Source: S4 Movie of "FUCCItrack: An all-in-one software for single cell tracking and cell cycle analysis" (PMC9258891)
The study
The authors present software that segments and tracks single cultured cells carrying the FUCCI2 cell cycle reporter, and measures cell cycle phases, migration and nuclear and cell shape. Most of the work uses MDA-MB-231 human breast cancer cells (MDA-FUCCI2); the caption does not name the line, and one passage cites this movie number for MCF7-FUCCI2, probably a numbering slip.

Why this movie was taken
To show the segmentation of one tracked cell. mCherry-hCdt1 (red) marks nuclei in G1; mVenus-hGeminin (green) marks nuclei in S/G2/M. Top row: mVenus, mCherry and a panel labelled Phase (the caption instead says SiR-Actin, a live F-actin dye). Bottom row: matching masks. Magenta outlines the segmented cell; a red or green line outlines the nucleus. The crop is re-centred on the tracked nucleus, so its migration is not shown directly. Widefield 10x imaging, one frame per 30 min; printed clock 0 to 32.5 h (of 90.5 h). No scale bar.

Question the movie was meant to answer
How do the reporter signals and the outlines of nucleus and cell change over time, and how well do the outlines follow the images?

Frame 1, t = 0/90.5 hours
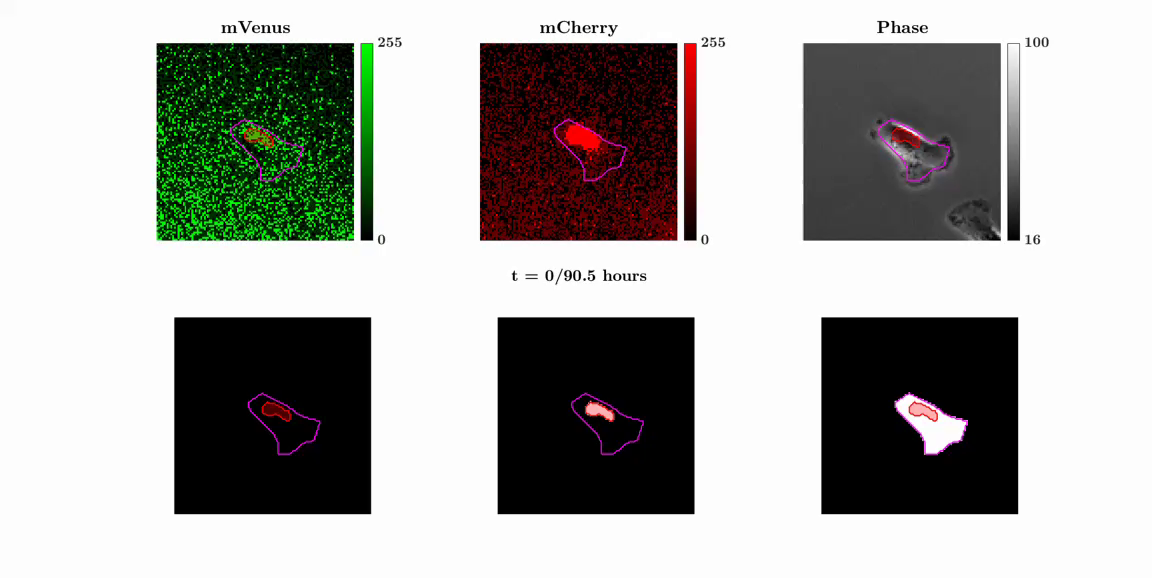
The film follows one cultured cancer cell, probably MDA-MB-231, whose nucleus reports its cell cycle phase through two proteins destroyed at opposite times. From other work, APC/C-Cdh1 degrades geminin from late mitosis through G1, while SCF-Skp2 removes Cdt1 once S phase begins. This lets Cdt1 license replication origins in G1 and keeps them from firing twice later. The FUCCI2 fragments inherit this timing, so a swap from mCherry-hCdt1 to mVenus-hGeminin would report S-phase entry. The experiment asks when such a swap occurs and how cell and nuclear shape change alongside it.

The cell is now in G1: its nucleus is strongly mCherry-positive, whereas mVenus shows only camera-like noise, stretched by the display, with no distinct nuclear signal. One frame cannot say how long ago it divided. The cell is adherent and asymmetric, its nucleus lying in the narrower body against a long, smooth side, with a wider, irregular, ruffled margin on the other side. That suggests polarity, though not yet a direction of travel. The third panel looks like phase contrast rather than F-actin. The cell outline captures the main body but cuts off some thin margin, so cell area may be underestimated. The bean-shaped nuclear mask covers about two thirds of the mCherry-filled region, but the saturated display inflates that region, so the mask need not be too small.

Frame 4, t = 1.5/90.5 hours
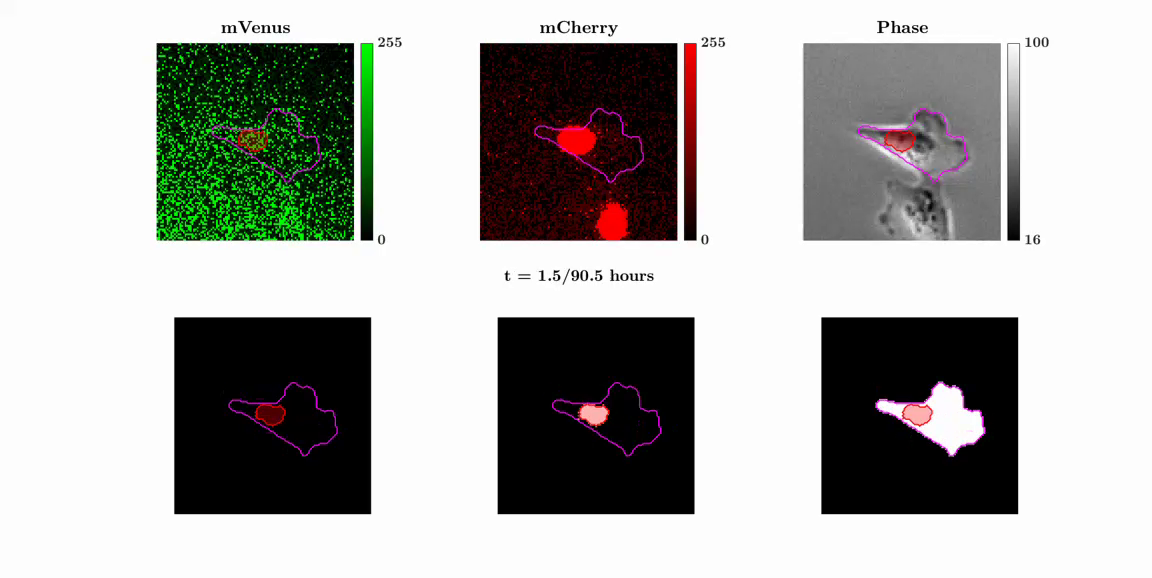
The cell remains in G1 while it remodels its cytoskeleton into a clear front and rear. Its nucleus stays mCherry-hCdt1-positive with no nuclear mVenus-hGeminin, so there is no sign of S-phase entry, although saturation hides any change in Cdt1 level. The cell first extends a broad margin on one side of the nucleus, then stretches into a long shape with a narrow tail on the other side, and finally shortens somewhat while its wide end splays into lobes. In other migrating cells, Arp2/3-driven actin growth spreads the front and myosin II pulls in the rear, probably the case here. A fixed-view companion movie of the same cell shows its nucleus travelling about 23 µm toward the broad margin, so this is a true front.

A neighbour, also in G1, ends up close enough to touch. The new lobe points away from it, perhaps a contact response, perhaps coincidence.

The nuclear mask becomes larger and rounder, by about half. The mCherry-filled region grows by a similar fraction, so the nucleus probably does spread as the cell flattens, although saturation makes its exact size uncertain.

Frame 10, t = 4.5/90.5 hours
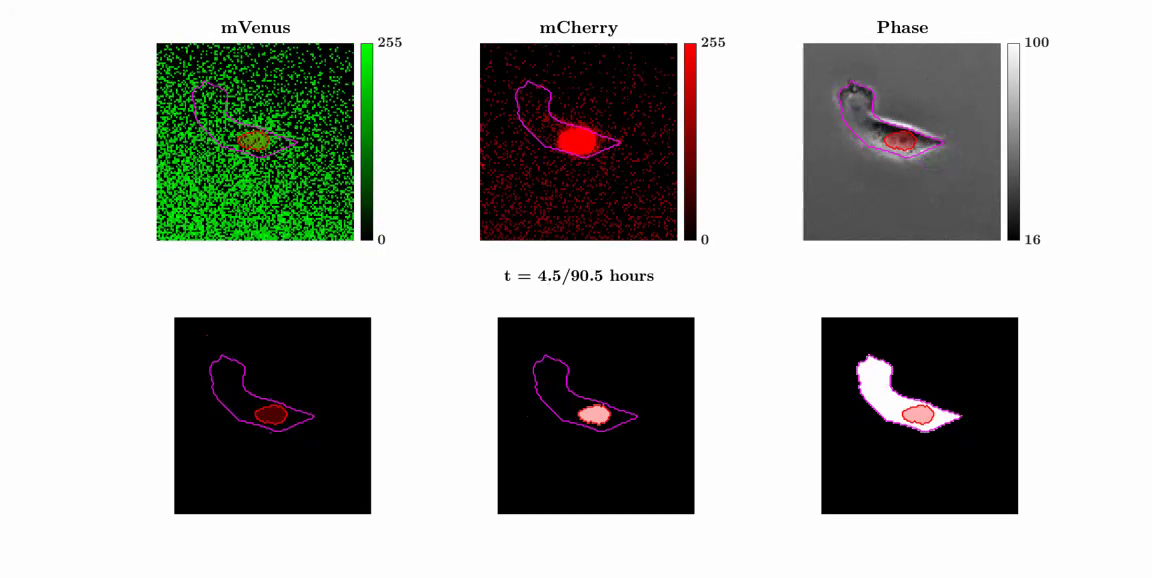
The cell stays in G1 but reverses its polarity: the narrow end I called the tail becomes the leading end. It starts ruffling at its tip by 2 h, while the old front is still broad, and widens over the next two hours. The old front narrows, then collapses into a point between 4 and 4.5 h as the new front bends into a curved lobe. Rac-driven actin assembly at the new front and RhoA–myosin II contraction at the old one probably explain this.

The old front points toward the neighbour, with a thin thread apparently joining them at 3.5 h, before the gap widens and the neighbour leaves the crop. This fits contact inhibition of locomotion better than the earlier lobe did, since that lobe retracts, but spontaneous repolarization remains possible.

The nucleus stays mCherry-hCdt1-positive without distinct mVenus-hGeminin, so repolarization needs no phase change. The cell outline initially misses the new ruffle, delaying the measured reversal.

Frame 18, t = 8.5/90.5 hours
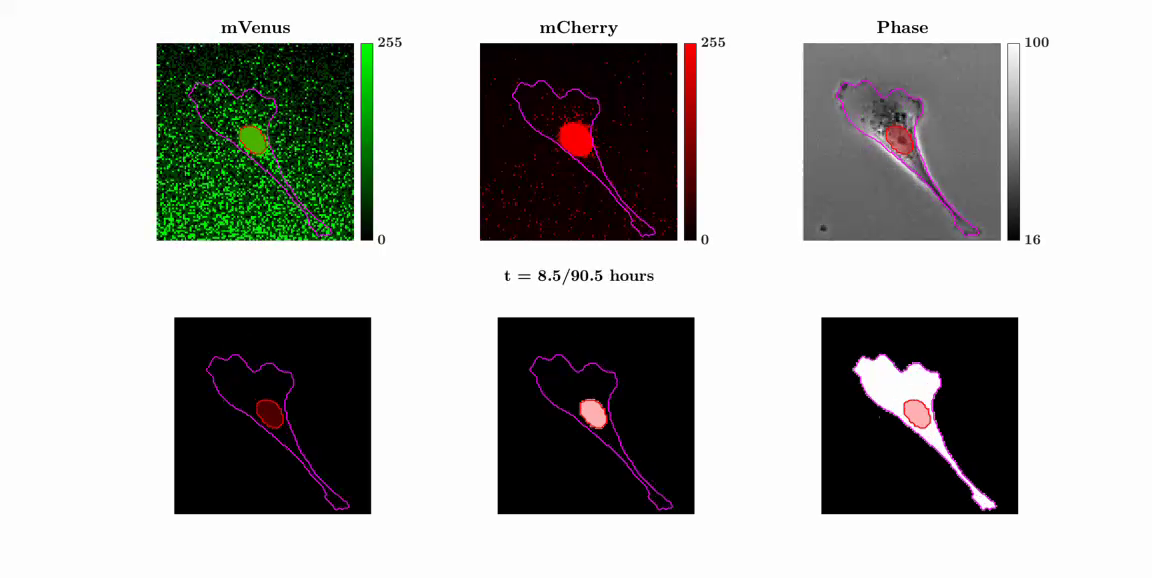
The cell is probably approaching or beginning S phase while migrating with its reversed polarity. A faint but even mVenus-hGeminin signal emerges above the noise in its nucleus and is clearest at 8 to 8.5 h. Geminin would accumulate this way once APC/C-Cdh1 is switched off. The nucleus remains saturated with mCherry-hCdt1, so Cdt1 loss is not visible. The mVenus mask is still empty and the nuclear outline remains red, so the software still scores G1.

The cell straightens into a narrow spindle by 6 h, its old front briefly splaying at the tip. From 6.5 h the new front spreads into a lobed fan while the rear thins into a long tail. A spot on the dish, if fixed, shifts rearward relative to the nucleus, as does the tail tip, suggesting that the nucleus advances while the rear stays attached, probably through persistent adhesions. The nucleus aligns with the spindle, then becomes rounder as the front widens. The cell outline captures both fan and tail well.

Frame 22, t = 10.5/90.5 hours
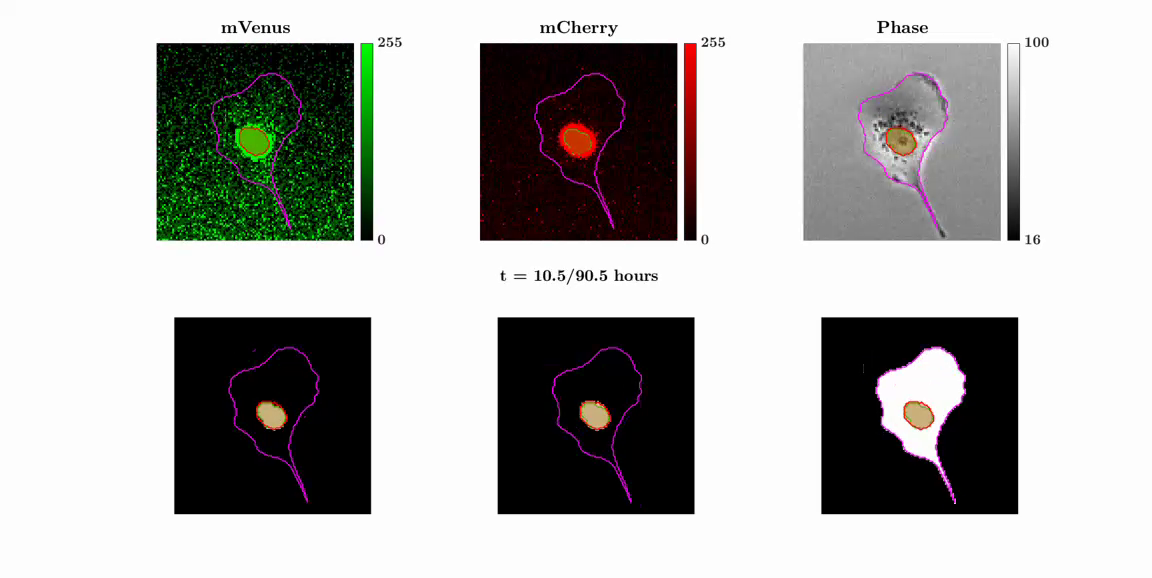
The cell has now probably crossed into early S phase, with both reporters present. Geminin keeps accumulating as APC/C-Cdh1 stays off, and by 10.5 h nuclear mVenus-hGeminin clearly outshines the background, even beyond the nuclear outline. The nucleus remains strongly mCherry-hCdt1-positive, so Skp2-dependent Cdt1 clearance is incomplete or has not begun. The software first registers this double-positive state at 10.5 h, when the mVenus mask fills. That is a threshold crossing rather than a sudden switch, at least 2 h after faint signal appeared.

The cell keeps its polarity but steers. Its lobed front smooths by 9 h, swings to one side, splits into two competing lobes at 10 h, then merges into a rounded front as the body broadens around the nucleus. Probably, local Rac–Arp2/3 protrusions compete for direction. The tail stays thin, and its tip, beyond the crop at 9.5–10 h, lies inside it at 10.5 h, suggesting partial retraction. The cell outline clips this tip.

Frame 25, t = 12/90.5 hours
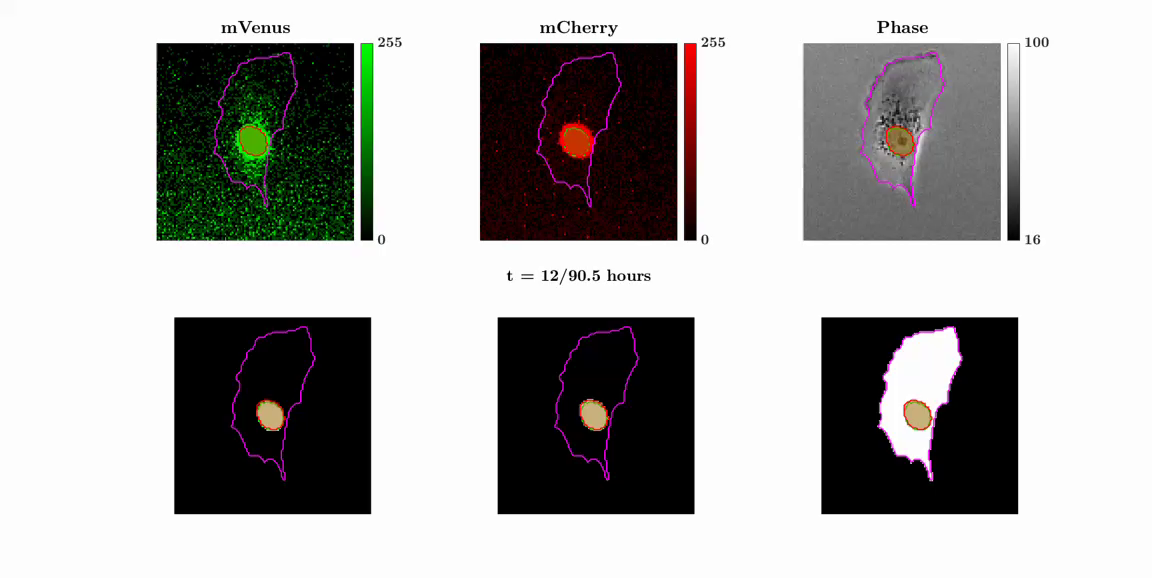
The cell, still double-positive and probably in early S phase, extends its front while its tail thins. The tail still ends in a dark knob near the crop edge at 11 and 11.5 h. By 12 h only a stub is visible, and the rear beside it is blunter. Up to 11.5 h the tip creeps forward by less than 10 µm, so its adhesion mostly holds while the nucleus advances. The sudden loss at 12 h could mean that the adhesion failed and actomyosin pulled the tail in, but a thread too thin to show in phase contrast could equally remain, so release is not established. The front first splits into several points at 11 h, then extends as one long lobe and broadens by 12 h, leaving the nucleus nearer the rear. The polarity set up earlier persists.

Nuclear mVenus-hGeminin stands out further above the noise, fitting continued accumulation, although display scaling may exaggerate this. The surrounding haze could be cytoplasmic reporter or out-of-focus light. mCherry-hCdt1 stays strong, so its clearance is still not evident. Both nuclear masks remain filled. The cell outline cuts off much of the tail at 11 and 11.5 h, so measured shortening precedes any real one.

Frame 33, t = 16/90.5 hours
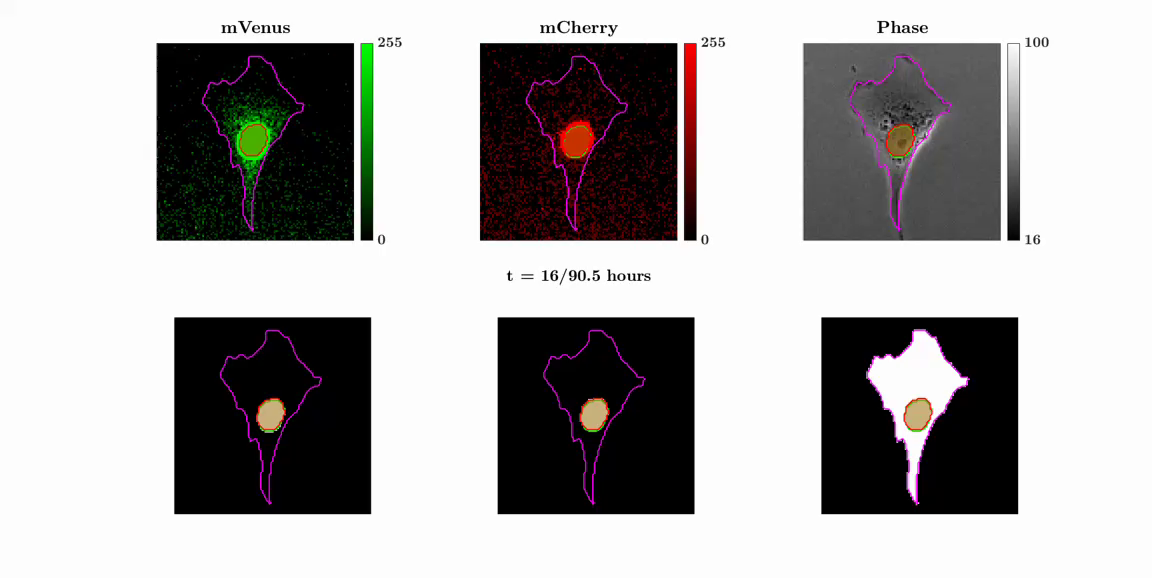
The cell, still double-positive, keeps advancing while its rear holds on, and its mCherry-hCdt1 begins to fall. The stub left at 12 h gains a faint thread by 12.5 h and becomes a long tail by 13.5 h. In the fixed-view companion movie the nucleus travels about 40 µm from 12 to 16 h, while the tail's visible end comes to lie roughly 10 µm behind where the stub ended. Stretching alone would not move the end backward, so the old thread probably persisted and thickened. A spot ahead of the front draws closer to the nucleus, as expected from forward travel. The front extends one pointed lobe at 12.5 h, splits, rounds at 14 h, then spreads by 15.5 h into a broad, cornered fan. Concave flanks between its corners and the tail suggest tension between adhesions.

Nuclear mVenus-hGeminin stands out further from fading noise, fitting continued accumulation. mCherry-hCdt1 still fills the nucleus, but its background grows noisier, as expected if the display is stretched over a weaker signal. In the companion movie nuclear mCherry is steady until about 15 h and a fifth lower by 16 h, so Cdt1 is probably starting to be cleared. Both masks remain filled.

The cell outline cuts off the thin tail at 14 h, and its end at 16 h, so these apparent shortenings are not true retraction.

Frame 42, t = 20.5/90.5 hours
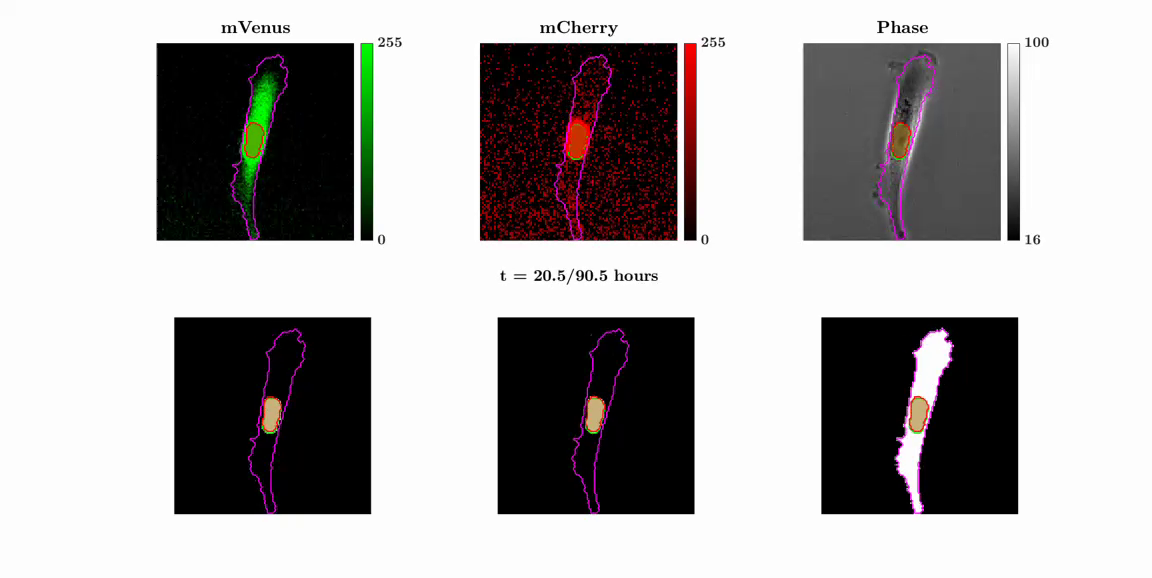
The cell abandons its broad front, and its body slides back toward its anchored tail while still double-positive. Its fan is smooth at 17 h, pushes out a side lobe by 17.5 h, shrinks by 19 h, and is gone by 20 h, when the cell is long and slim. In the fixed-view companion movie the nucleus reverses by about 34 µm between 19 and 20.5 h, while the far end of the tail stays in place. Probably the front's adhesions give way and actomyosin and elastic tension along the axis pull the body toward the rear adhesions that still hold. The nucleus narrows with the body, as it did at 6 h, its short axis falling by almost a third, suggesting that lateral squeezing shapes it. By 20 h the rear has a wider, ragged margin on one side, perhaps new protrusion during this reversal.

mCherry-hCdt1 still marks the nucleus but weakens against ever noisier background; in the companion movie it falls to less than half its earlier level by 20.5 h, which supports Cdt1 clearance in S phase. mVenus-hGeminin strengthens as its noise fades, but now extends far along the body, so the earlier haze is probably partly cytoplasmic reporter or autofluorescence; a thicker, narrower cell would also brighten it.

Both masks stay filled; the tail reaches the crop edge, so cell length is underestimated.

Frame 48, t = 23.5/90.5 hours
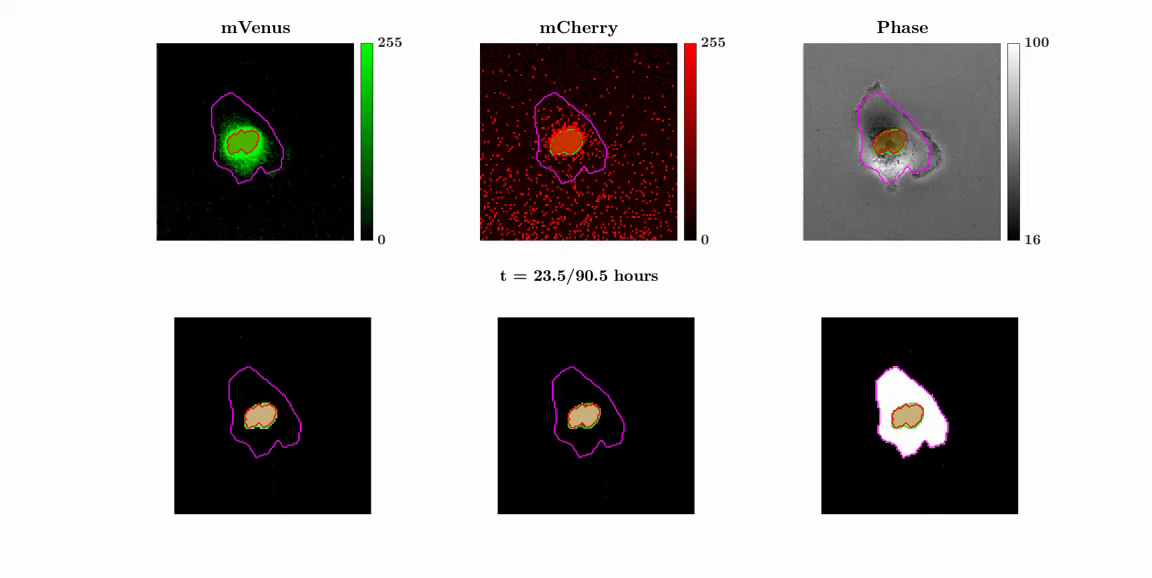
The cell rebuilds its front, resumes its forward course and then loses its long tail. In the fixed-view companion movie the nucleus drifts slightly further rearward until 21.5 h, then advances about 54 µm by 23.5 h, so the earlier reversal was temporary. The ragged rear margin seen at 20 h disappears by 21.5 h and never became a new front. Instead, the narrow leading end curls into a lobe and spreads into a fan by 22 h, before shrinking. The tail still reaches the crop edge at 23 h, but in the wider view it stretches about 100 µm behind the nucleus at 22.5 h, has let go of its far end by 23 h, and is gone by 23.5 h, when the cell is compact. Loss within an hour suggests elastic and actomyosin-driven recoil after rear adhesions failed. A neighbour's front reaches that far end at 22–22.5 h, so contact may have triggered the release, or merely coincided with it. The bright rear beside the nucleus fits a thickened cell body, not mitotic rounding, since the cell stays spread and extends a side lobe that the outline misses.

The nucleus widens as squeezing eases, then lies crosswise with a notched outline. The mVenus haze dims where the front flattens and gathers in the thicker body, supporting a thickness effect. Both masks remain filled, yet in the companion movie nuclear mCherry falls to the display floor by 22 h, so most Cdt1 is probably already cleared.

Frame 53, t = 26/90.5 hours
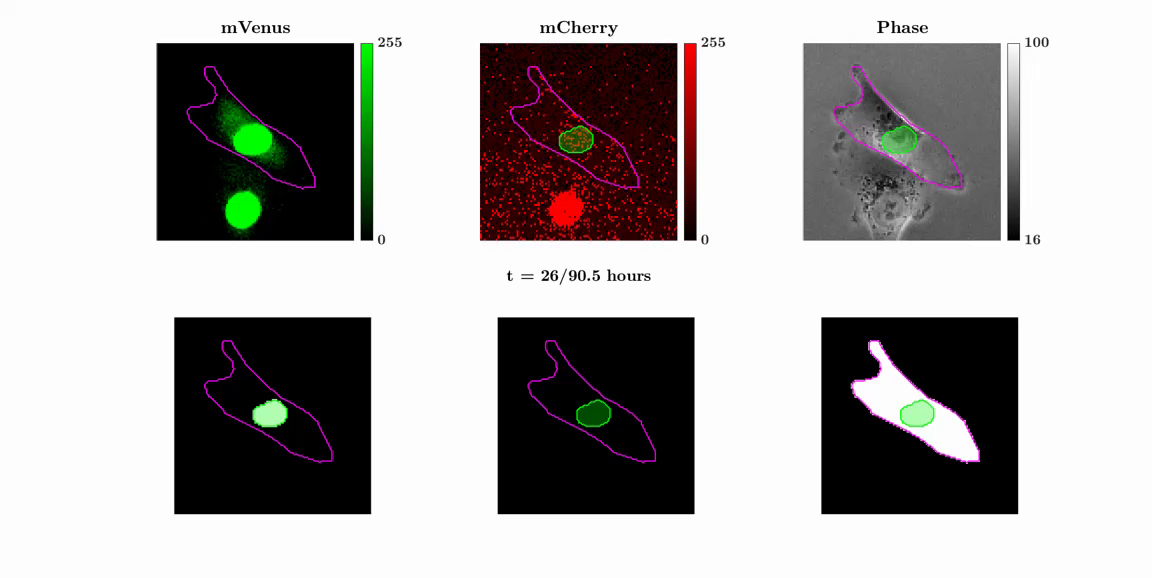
The cell loses its last visible Cdt1 and so is now firmly in S or G2, since these reporters cannot separate the two. In this stretched display nuclear mCherry-hCdt1 is still distinct at 24 h, weakens from 24.5 h and is barely above the noise by 26 h, while mVenus-hGeminin becomes a sharply bounded nuclear signal. The companion movie, whose brightness appears steady, shows that this is only the end of a decline begun at about 15 h. The neighbour's nucleus remains bright for both reporters, arguing against a failing mCherry channel. SCF-Skp2 probably degrades the Cdt1 fragment here. A slow loss spread over many hours makes "early S phase" from 10.5 h better read as G1/S or early S. The software's empty mCherry mask at 24.5 h marks a threshold late in the decline, not its start.

After losing its tail the cell makes little net progress, and the neighbour catches up with a ruffled front and touches by 25 h. The tracked cell's pointed process on that side has already gone by 24.5 h; after contact it extends a sideways lobe, then stretches across the neighbour's front, perhaps contact-guided. The nucleus rounds from bean to oval, and the cell outline excludes the neighbour, though their overlapping border is uncertain.

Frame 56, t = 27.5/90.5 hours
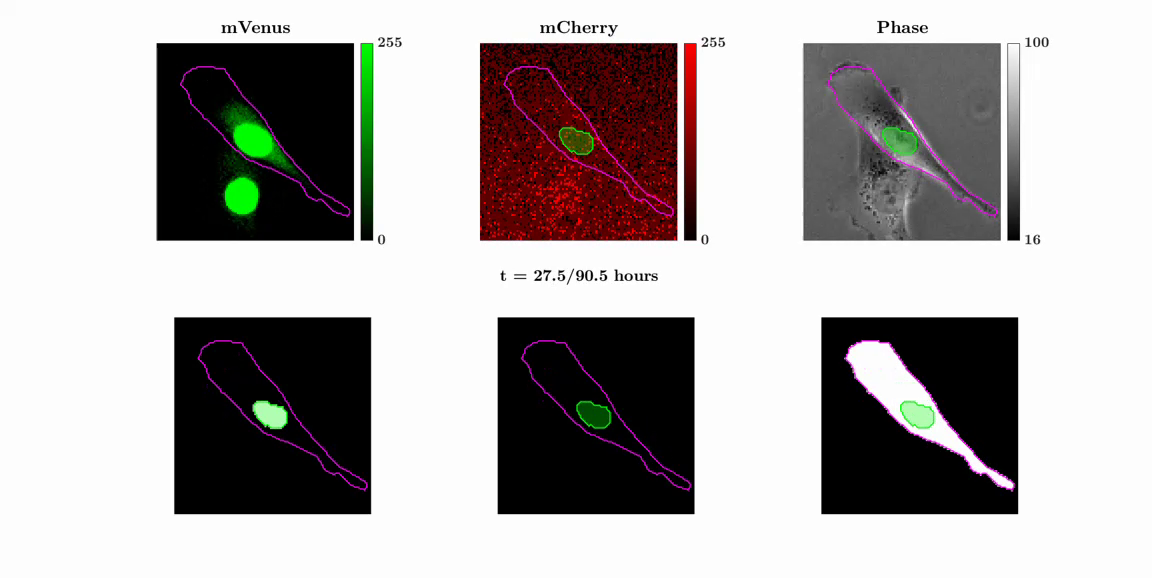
The tracked cell stays in S or G2 and settles on one front after its stretch along the neighbour. Its forked end fills in to a two-lobed margin by 26.5 h, then a broad curved lobe at 27 h and a smooth rounded front by 27.5 h. The fixed-view companion movie shows the nucleus moving about 20 µm toward this front, so it leads. The opposite end, still wide at 26.5 h, pinches into a knobbed tail and then a thin one, probably through actomyosin contraction against lingering adhesions. The neighbour stays in contact and its nucleus comes closer by following, without obvious repulsion. The nucleus elongates along the cell axis as the body narrows, consistent with lateral squeezing.

The neighbour now loses mCherry-hCdt1 too, fading from 26.5 h almost into the noise by 27.5 h while keeping mVenus-hGeminin, so it probably also clears Cdt1 in S phase. A failing mCherry channel does not explain this, because in the companion movie a third cell nearby is strongly mCherry-positive at 27–27.5 h. The later loss in the neighbour fits degradation timed within each cell.

The cell outline follows front and tail well.

